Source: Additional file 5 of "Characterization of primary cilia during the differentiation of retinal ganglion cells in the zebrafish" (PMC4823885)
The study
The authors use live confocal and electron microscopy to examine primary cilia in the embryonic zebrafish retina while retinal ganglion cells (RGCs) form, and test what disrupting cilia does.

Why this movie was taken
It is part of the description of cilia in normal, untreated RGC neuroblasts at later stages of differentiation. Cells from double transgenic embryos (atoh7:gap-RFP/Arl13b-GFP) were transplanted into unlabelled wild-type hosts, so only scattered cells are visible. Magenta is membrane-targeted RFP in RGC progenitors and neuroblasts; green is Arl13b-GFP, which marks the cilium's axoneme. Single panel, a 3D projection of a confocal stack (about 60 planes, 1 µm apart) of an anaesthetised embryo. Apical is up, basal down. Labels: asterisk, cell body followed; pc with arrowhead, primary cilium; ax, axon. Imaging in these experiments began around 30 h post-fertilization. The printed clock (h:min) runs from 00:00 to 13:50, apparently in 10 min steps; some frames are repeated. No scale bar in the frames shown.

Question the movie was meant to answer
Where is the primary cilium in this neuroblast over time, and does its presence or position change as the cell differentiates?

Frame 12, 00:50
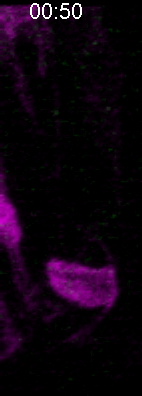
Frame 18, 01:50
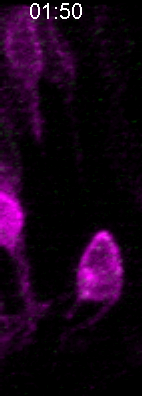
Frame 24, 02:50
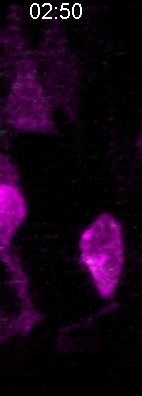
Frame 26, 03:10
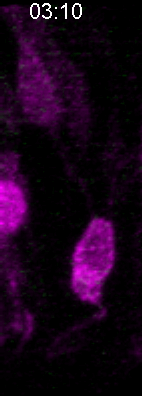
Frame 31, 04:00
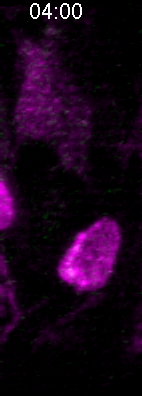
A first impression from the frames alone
The ciliary signal has three phases: one stable bright spot, hours of flicker, then a steady growing rod at the dendritic pole. Seen: a strong compact Arl13b spot until about 00:30; no distinct spot at 00:50-01:30; weak foci that come and go until 06:10; a gap at 06:20-07:10; then continuous detection from about 07:20, with rod growth between 10:50 and 12:50. Late Arl13b rises while soma RFP falls, so a general brightness change does not explain it. Inference: the mother-centriole cilium inherited from the apical process may be dismantled or reduced to a stub during axon-stage polarisation, with a longer neuronal cilium built later. Concealment, Arl13b trafficking or depth change could explain individual gaps.

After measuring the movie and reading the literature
Neuron's cilium fades, flickers, then returns larger
In one young zebrafish retinal neuron the glowing marker of its antenna-like cilium is bright, then weak and intermittent for hours, then steady where dendrites form; the paper already charts this, and only the late brightening and lengthening, seen in this cell and one of two others, is unreported.

The decisive tests cannot be run here: no basal-body marker, no second ciliary marker, 10 min sampling. Whether the cilium is dismantled and rebuilt is untested. And the full sequence ending in a larger cilium holds in 2 of 3 testable cells, not all.

What is seen, in this one cell: a retinal ganglion cell neuroblast whose axon is already out carries a compact bright Arl13b-GFP spot for half an hour. It falls to the level of spurious peaks in other cells by 00:50. For five hours a weaker focus comes and goes around the soma, then is near-continuous from 05:10 to 06:10, and is lost in one 10 min step. It returns from about 07:20 at the pole where filopodia and dendrites form, and is marked in every frame from 07:30.

Two refinements. Some 'off' frames at 01:40-02:30 hold a weak unmarked focus, so part of the flicker is a detection threshold. The late rod does not grow steadily: the returned cilium matches the early spot until about 11:00, steps up at 11:10-11:50, and then stays level. Against the early spot it ends about 1.5 times longer and 1.8 times brighter. This survives subtraction of red crosstalk, and a simulated rotating rod does not reproduce it: turning in-plane barely changes the sum and lowers the peak, while both rose.

Other cells: a detectable gap followed by return occurs in both other testable movies. The return is larger in Additional file 4 (8,298 to 15,241) and dimmer in Additional file 2 (14,064 to 8,477). On my reading of Fig. 4, a cilium is seen again after such a gap in 8 of 14 open-triangle cells.

The paper holds most of this. Fig. 5e prints this cell with and without its cilium and Fig. 4 plots essentially these phases in a matching row. The text reports transient disappearance at the start of filopodial activity and a cilium always at the dendritic base. I did not find late size or brightness reported, though the 13:50 panel shows the rod. Fig. 3b, opened for the second cell, stops before its gap.

Outside the paper, chick newborn neurons retain an Arl13b particle that elongates into a remodelled cilium, but at delamination (PMC7252506). The micrographs here, with short cilia in basal neuroblasts, lean towards real shortening in the gaps without proving it.

Verdict: real and mainly reported by the authors. What remains is a late size increase, in 2 of 3 cells, of untested cause.

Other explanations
1. Detection limit or depth as main cause of the gaps (25%). For: 20x 0.7 NA, 1 um steps, near-resolution spot, clipped black level, weak foci in 'off' frames. Against: soma red stays bright through the gaps.

2. Arl13b leaves a persisting axoneme (15%). For: single marker. Cannot be excluded.

3. The rod is an end-on cilium turning in-plane (about 8% as main cause). Tested: a simulated rod (10 or 14 px long, maximum projection) viewed end-on has 90-97% of its in-plane summed signal and 1.4-1.8 times its in-plane peak. Observed: the sum about doubles and the peak rises to saturation, the opposite for the peak. The simulation assumes a point-spread size; it omits depth attenuation and saturation.

4. Another cell's cilium, mistaken or merged. For: second weak focus to the right in frames 65-71, 75, 90. Against: it stays separate while the rod enlarges.

5. General brightening. Against: soma red and green background fall, noise constant. Slow accumulation of Arl13b-GFP in the cilium alone is not excluded, though length rises too.

6. Red crosstalk. Explains the weakest phase-2 foci (those with residuals equal to other cells), not the late change.

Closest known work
PMC4823885 (source; opened) is nearest: same cell, gaps and late continuous cilium plotted. Left as new: the size and brightness time course, with late enlargement in 2 of 3 cells.

PMC7252506 (passages read): chick neural tube neurons shed most of the cilium and keep an Arl13b+ particle (46 of 51 cells) that elongates (0.99 to 1.29 um) as the apical process retracts; axoneme and IFT recover. Same: loss then elongation of an Arl13b structure in a new neuron. Differs: at delamination, not between axon and dendrite stages; no second gap in the passages read.

PMC1636330 (passages read): zebrafish RGC centrosome stays at the retracting apical tip (20 of 20 cells) while the axon extends. Same cell type, no cilium marker.

Not opened, search summaries only: PMC11670249 (permanent cilia loss with docked centrioles in granule neurons; no regrowth), PMC10252524 (cilium length in human iPSC-derived neurons), PMC4522564 (cilia in migrating interneurons).

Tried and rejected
Results against the reading:
- File 2 returns dimmer: median sum 14,064 (frames 44-56) to 8,477 (86-95), p = 0.06; length unchanged, 9.8 and 10.4 px. Neighbouring cells crowd this one and the earlier spot is saturated.
- File 4 returns larger (8,298 to 15,241; length 9.7 to 11.5 px), but only 6 distinct late frames (41-46), one of them as low as 8,740, and the spot lies on bright red. With 30% red subtracted: 4,067 to 7,037, p = 0.03.
- In the main movie the returned cilium equals the early spot until about 11:00, growth is stepwise, and some 'off' frames hold a weak focus.

Rejected by test: gain change, merging, rotation alone and red crosstalk as cause of the enlargement, repeated frames.

Method failures: the red-outline tracker lost the soma in several frames from 42 and most from 55 on, replaced by arrowhead-anchored measurement, which sees only frames the authors marked. Frame 7 in a check and frames 7 and 53 in a check are mis-measured and unused. No pixel scale; lengths stay in pixels.

